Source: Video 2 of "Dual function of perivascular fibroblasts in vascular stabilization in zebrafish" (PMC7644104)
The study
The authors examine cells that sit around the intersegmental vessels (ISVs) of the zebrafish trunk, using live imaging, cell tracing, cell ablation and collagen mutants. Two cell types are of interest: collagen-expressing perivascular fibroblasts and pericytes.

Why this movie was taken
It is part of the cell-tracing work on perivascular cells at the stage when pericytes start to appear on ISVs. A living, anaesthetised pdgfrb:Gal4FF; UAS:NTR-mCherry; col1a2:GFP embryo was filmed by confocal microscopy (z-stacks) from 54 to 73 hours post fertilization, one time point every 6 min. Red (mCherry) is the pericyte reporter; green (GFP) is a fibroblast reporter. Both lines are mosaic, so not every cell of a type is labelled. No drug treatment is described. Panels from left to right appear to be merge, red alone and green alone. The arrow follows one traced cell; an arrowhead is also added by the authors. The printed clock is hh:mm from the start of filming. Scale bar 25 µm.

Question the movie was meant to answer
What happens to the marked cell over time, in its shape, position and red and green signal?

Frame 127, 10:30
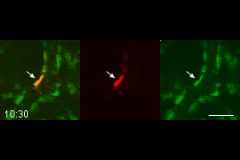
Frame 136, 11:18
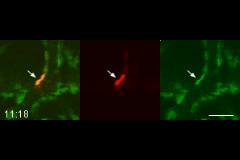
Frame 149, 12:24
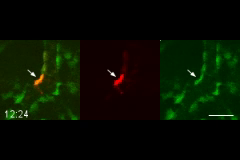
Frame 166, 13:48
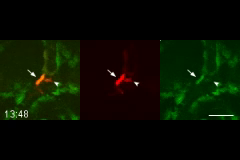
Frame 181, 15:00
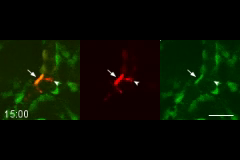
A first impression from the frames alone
The limb forms where a faint thread already stood for almost three hours, so it may be a pre-laid filament that fills. Seen: a very faint mCherry thread appears beside the waist at about 10:42-11:00 and is seen again near 11:54, 12:24 and 12:54. At 13:24-13:48 a solid limb of about 10 µm appears at the same site, pointing the same way. Inference: the outgrowth may be two steps, a fine pioneer process that crosses and attaches, followed by rapid entry of cytoplasm. The apparent growth in about 24 min would then be filling and not tip advance. Why the site stays fixed at the waist is unexplained; a local vessel or matrix cue is possible.

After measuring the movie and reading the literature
A pericyte limb forms along an earlier thread
In one young zebrafish pericyte, a thick side arm appeared where a faint, shorter red thread had been visible for about three hours, but at one picture every six minutes the movie cannot tell whether the thread filled up or a new arm grew out along it.

What the movie cannot settle comes first. Identity of the thread, attachment and entry of cytoplasm are untested here: the movie is a compressed projection with a cytosolic reporter at 6 min steps. One test went against the first reader, because the thread does not span the limb. Another is mixed, because brightening partly travels outward. Everything below concerns one limb of one cell in one embryo.

The traced cell changes from a vessel-hugging fibroblast to a red pericyte and sends a thick arm into the vessel's width at 13:36. A faint red ridge already stood at that site. It beats all 260 background positions in both panels over most windows from 10:30 (12.4-12.9 h is weak, with the ridge one to two rows higher) and has no match on the cell's other side. It passes the single-time-point test in 29 of 32 red and 19 of 32 merge time points. Early red haze passes the same red test in 23 of 60 time points, though never in the merge panel, so the onset is approximate. Bleed-through and copied blocks are excluded.

The thread reaches 5-7 µm and the limb 9-11 µm. When the limb forms, the inner 5 µm all begin to brighten at 13:36, but half-rise moves outward from 13:42 to 13:54. Body, stalk and far wall hold steady, so focus is unlikely. This fits a short process that thickens from its base and then extends. It also fits a quick new outgrowth along the same path.

The lower process of the same cell was thin for hours and thickened gradually after about 11 h. So two of two lasting processes measured were thin first, but only the limb changed abruptly. A third faint line never filled. In S3 the arrowheaded arc had no visible forerunner, 0 of 1, and the standing bridge cannot be told from blur.

The paper shows the limb and draws the lower process as a thin line before it is thick (Fig 4A). It skips 10:30-13:30 and describes no growth steps. Fine processes on perivascular fibroblasts are in Fig 3D. Thin protrusions maturing into branches are established in neurons, and adult pericyte processes extend by adding cytoplasm. What is left as new is the earlier, shorter thread and the limb's timing.

Verdict: the thread is real (about 90%). That it became the limb's base is the best single reading, at about even odds. The mechanism cannot be told. Raw stacks with a membrane reporter at 1 min would decide.

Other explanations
1) Ordinary fast outgrowth from the body, running over or beside the old strand: about 28%. For: half-rise moves outward; other faint strands lie in the channel (y85 line, far wall); 6 min sampling and the arrowhead hide the decisive minutes. Against: exact row match, first rise simultaneous over x46-50.
2) Repeated short protrusions at a favoured site, the 13:36 limb being the one that lasted: about 17%. For: merge ridge passes in only 19/32 time points; ridge weaker at 11:12-11:36; an upper branch brightens at 13:42-13:48 and fades by 13:54. Against: red ridge present in 29/32.
3) Focus or depth shift: about 4%. For: 2 px jump at the same moment. Against: body, stalk and far wall steady; z-stacks taken.
4) Compression or bleed-through: about 1%. Against: two panels agree, values refresh, green ridge absent.
A body-wide rise in mCherry does not explain the step, but may explain why the thread only becomes visible at about 10:30.

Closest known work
Nearest: PMC7644104 (source, opened): same cell and limb, and the lower process drawn thin before thick. Left as new: the earlier, shorter thread at the limb site and the timing of the limb's brightening.
PMC8899016 (opened): a filopodium must be entered by a microtubule to mature into an axon branch; same thin-then-branch logic, in neurons with known cytoskeleton.
PMC6057109 (opened): adult brain pericyte processes extend by adding cytoplasmic material, over days; cites Ando 2016 for zebrafish pericytes extending and contracting long processes. I did not open Ando 2016.
PMC8537713 (opened): zebrafish mural cell review; long thin processes, no formation kinetics in passages read.
PMC6173884 (opened): thin pericyte nanotubes bridging vessels, in fixed tissue and culture.
PMC4559444, PMC6735362 (search abstracts only): filopodia maturing into neuronal branches; pericyte filopodia in migration.

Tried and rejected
Focus shift, copied blocks, green bleed-through: rejected. Full-length crossing and attached thread: not supported. Pure in-place filling without a front: not supported, half-rise travels outward. Abrupt filling shared by several branches: dropped, the lower process thickens gradually over hours. Any faint strand fills: rejected, y85 line stays dim. S3 bridge as a repeat: dropped; the bridge side is brighter than the cell's outer side in 8 of 10 sampled frames, not in frames 25 and 49, so blur and background are not excluded. S3 arc: no earlier strand on registered averages.

